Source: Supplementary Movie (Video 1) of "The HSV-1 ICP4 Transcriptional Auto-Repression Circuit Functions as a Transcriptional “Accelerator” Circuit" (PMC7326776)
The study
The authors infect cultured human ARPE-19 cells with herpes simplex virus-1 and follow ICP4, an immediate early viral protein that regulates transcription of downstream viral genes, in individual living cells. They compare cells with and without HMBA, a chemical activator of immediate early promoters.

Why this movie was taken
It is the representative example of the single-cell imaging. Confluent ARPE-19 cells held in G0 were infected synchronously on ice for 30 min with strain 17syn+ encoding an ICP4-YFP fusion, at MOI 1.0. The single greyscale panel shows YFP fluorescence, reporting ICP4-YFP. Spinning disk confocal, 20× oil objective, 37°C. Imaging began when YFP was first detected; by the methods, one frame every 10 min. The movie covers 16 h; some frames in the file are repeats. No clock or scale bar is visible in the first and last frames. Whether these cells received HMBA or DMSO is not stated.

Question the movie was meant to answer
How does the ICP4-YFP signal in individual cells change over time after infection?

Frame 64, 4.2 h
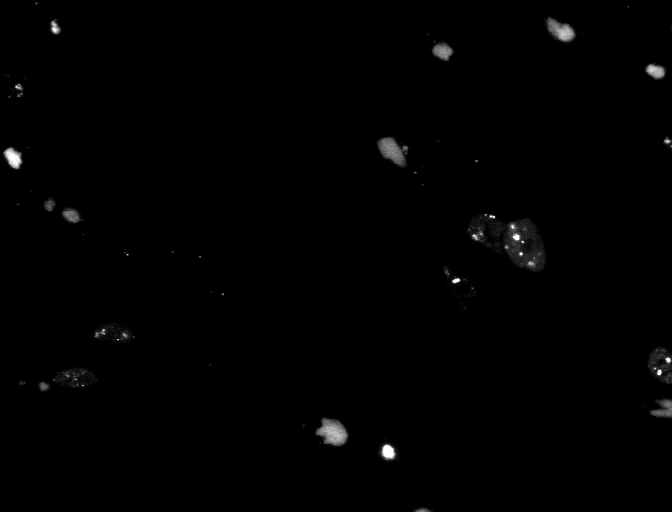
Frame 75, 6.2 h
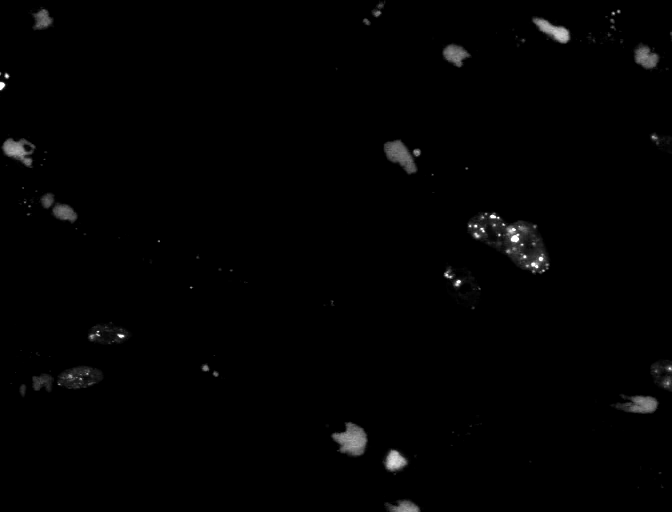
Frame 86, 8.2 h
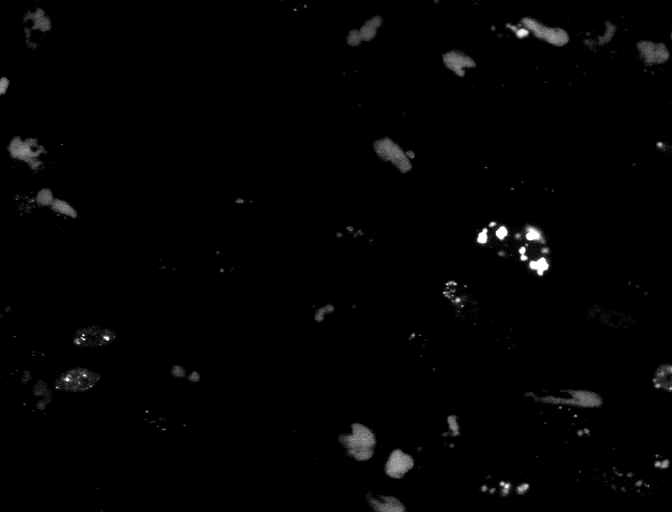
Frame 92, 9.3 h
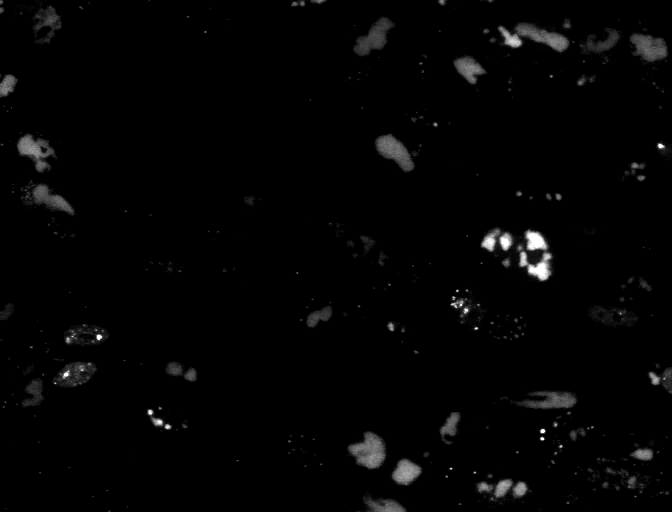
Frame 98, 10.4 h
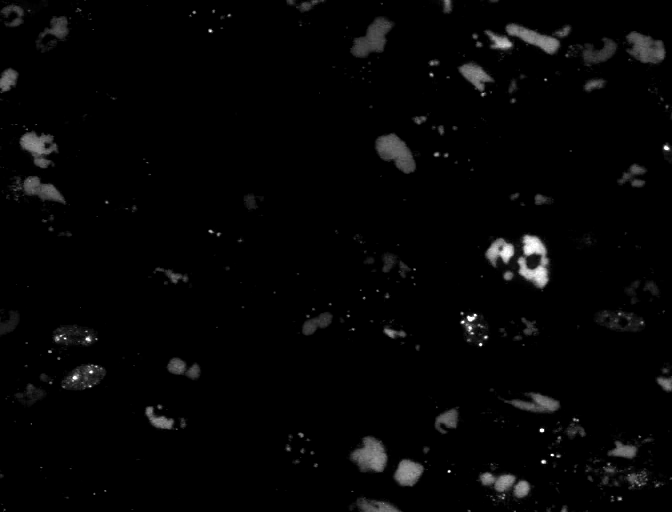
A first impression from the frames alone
Two touching nuclei with very different early ICP4 levels convert together. Seen: at 0.0-2.2 h the right nucleus holds clearly more ICP4 than its left neighbour. Both then multiply their foci, and both lose their diffuse pool and form several intense bodies between about 6.5 and 7.6 h. Elsewhere onset and conversion are scattered over many hours, even between adjacent nuclei. Inference: the two may share cytoplasm (a binucleate or fused cell) and so share viral replication proteins or host state. They could also be sister cells or coupled neighbours. Coincidence cannot be excluded from one pair.

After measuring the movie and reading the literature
Two touching infected nuclei switch at the same time
In one pair of touching herpes-infected nuclei, holding about twofold different amounts of the viral protein ICP4, both lost their diffuse ICP4 and grew large bright bodies within about 10-20 minutes of each other; a second neighbouring pair matched on only one of these two measures, so chance is not excluded and the cause is untested.

In herpes simplex infection ICP4 first spreads through the nucleus with small foci, then collects in growing replication compartments (established). Did two touching nuclei make this change together despite unequal ICP4?

The decisive tests cannot be run here: there is no membrane dye, lineage, replication marker or second movie. A count also limits the claim. Of two adjacent pairs scored, only one, the touching pair, is synchronous on both measures.

In that pair the right nucleus appeared a few frames earlier and held over five times the left one's signal at frame 41, a gap exaggerated by the clipped black level. At frame 75 it still held about 2.3 times as much, with nearly twice the diffuse level, 23 against 13. Both diffuse pools then collapsed while bright bodies grew. The right reached 80% of peak at frame 78.1, the left at 79.1; bright area doubled at 79 and 80. The lag is 10-16 minutes. A separate curve alignment of bright area gave a longer lag at the edge of its range and is unreliable. Unconverted nuclei held steady in those frames, and the drop is seen in the left nucleus away from the right one's glare, so this is not an imaging artefact.

The second pair, at lower left and clearly separated, first appeared about 21 frames apart and lost diffuse signal 2-3 frames apart. But bright-body growth in one came about 12 frames after the other, and its total signal dipped meanwhile, so movement or focus may contribute. It is not a clean second case. A third neighbour, C, did not follow the touching pair.

Cause is open. Coincidence, helped by similar start times, is the likeliest single reading. Reshuffling five diffuse-loss times gives pairs this close in 6.7% of cases, the lowest value this sample allows, with pairs chosen after looking. A shared cytoplasm is possible, but the persisting twofold diffuse difference counts mildly against it. Matched host state or a local signal are further options. Delays from first detection to conversion ranged from about 51 to 86 frames in four nuclei, which keeps a pair-specific cause alive.

The source paper plots whole-cell ICP4 traces and nothing on foci or neighbours. The nearest opened paper shows the conversion and its variability, not pairs. A recalled 1994 study of binucleate cells, not found, may be a precedent.

Useful next: score many binucleate, sister, touching and distance-matched pairs with a membrane dye and a replication marker.

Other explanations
1. Shared cytoplasm, L/R only (binucleate or fused cell), ~25%. For: a gap early, then contact to the end; tight timing on both measures. Against: the diffuse level stays about twofold different up to conversion, where a shared pool of new ICP4 would be expected to even out; weak, because clipping, optical section and import capacity also matter. Untested.
2. Matched host state, such as sister cells, ~15%. For: would cover touching and separated neighbours. Against: no lineage seen; A/B do not match in bright-body growth. Untested.
3. Local signal or newly arriving virus, ~7%. For: new foci appear around A/B before their diffuse loss; C gains a focus cluster at ~74. Against: C keeps its faint diffuse pool and does not convert with L/R. Untested.
4. Imaging artefact, <3%: excluded for L/R by far-left L and by A, B, C. For A's diffuse loss, movement or focus is not excluded, since its total also dips.
5. One lobed nucleus, <3%: a gap at frames 25-41 and a step in diffuse level.

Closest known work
Nearest opened: PMC6570482 (passages), live imaging of ICP4 going from diffuse to foci that are replication compartments, with large differences in timing between cells. Same: the conversion and its variability. Left as new: near-simultaneous conversion in one touching pair with unequal ICP4.
PMC8123221 (passages): EYFP-ICP4 compartments grow, fuse and fall in number over 6-9 h. Same: merging. Differs: not about pairs of nuclei.
PMC6546242 (passages): review; compartments coalesce and share viral proteins inside one nucleus. Differs: nothing on pairs in the passages returned.
PMC5676043 (passages): cell cycle and local density affect whether viral expression starts. Differs: not conversion timing in pairs.
Recalled, not found by search, a lead only: de Bruyn Kops and Knipe 1994, similar patterns of replication structures in the two nuclei of binucleate cells.

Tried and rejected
A/B as a full second case: rejected after a dedicated measurement; diffuse loss agrees within ~2-3 frames, bright-body growth differs by ~12 frames.
Focus, lamp or scaling change for L/R: rejected. Glare from R into L: rejected.
Mature bright nuclei as brightness controls: first run failed; the repeat was only partly usable because neighbours enter the boxes and nuclei evolve.
Bright-area lag by cross-alignment: best fit at the edge of the search range (L later by 5 frames), discarded as unreliable; it does run against the 1-frame lag from area doubling.
F: leaves the field, not scored. C: no diffuse collapse by frame 118, so no conversion time.
Literature searches for synchrony in binucleate or fused infected cells: nothing on point.

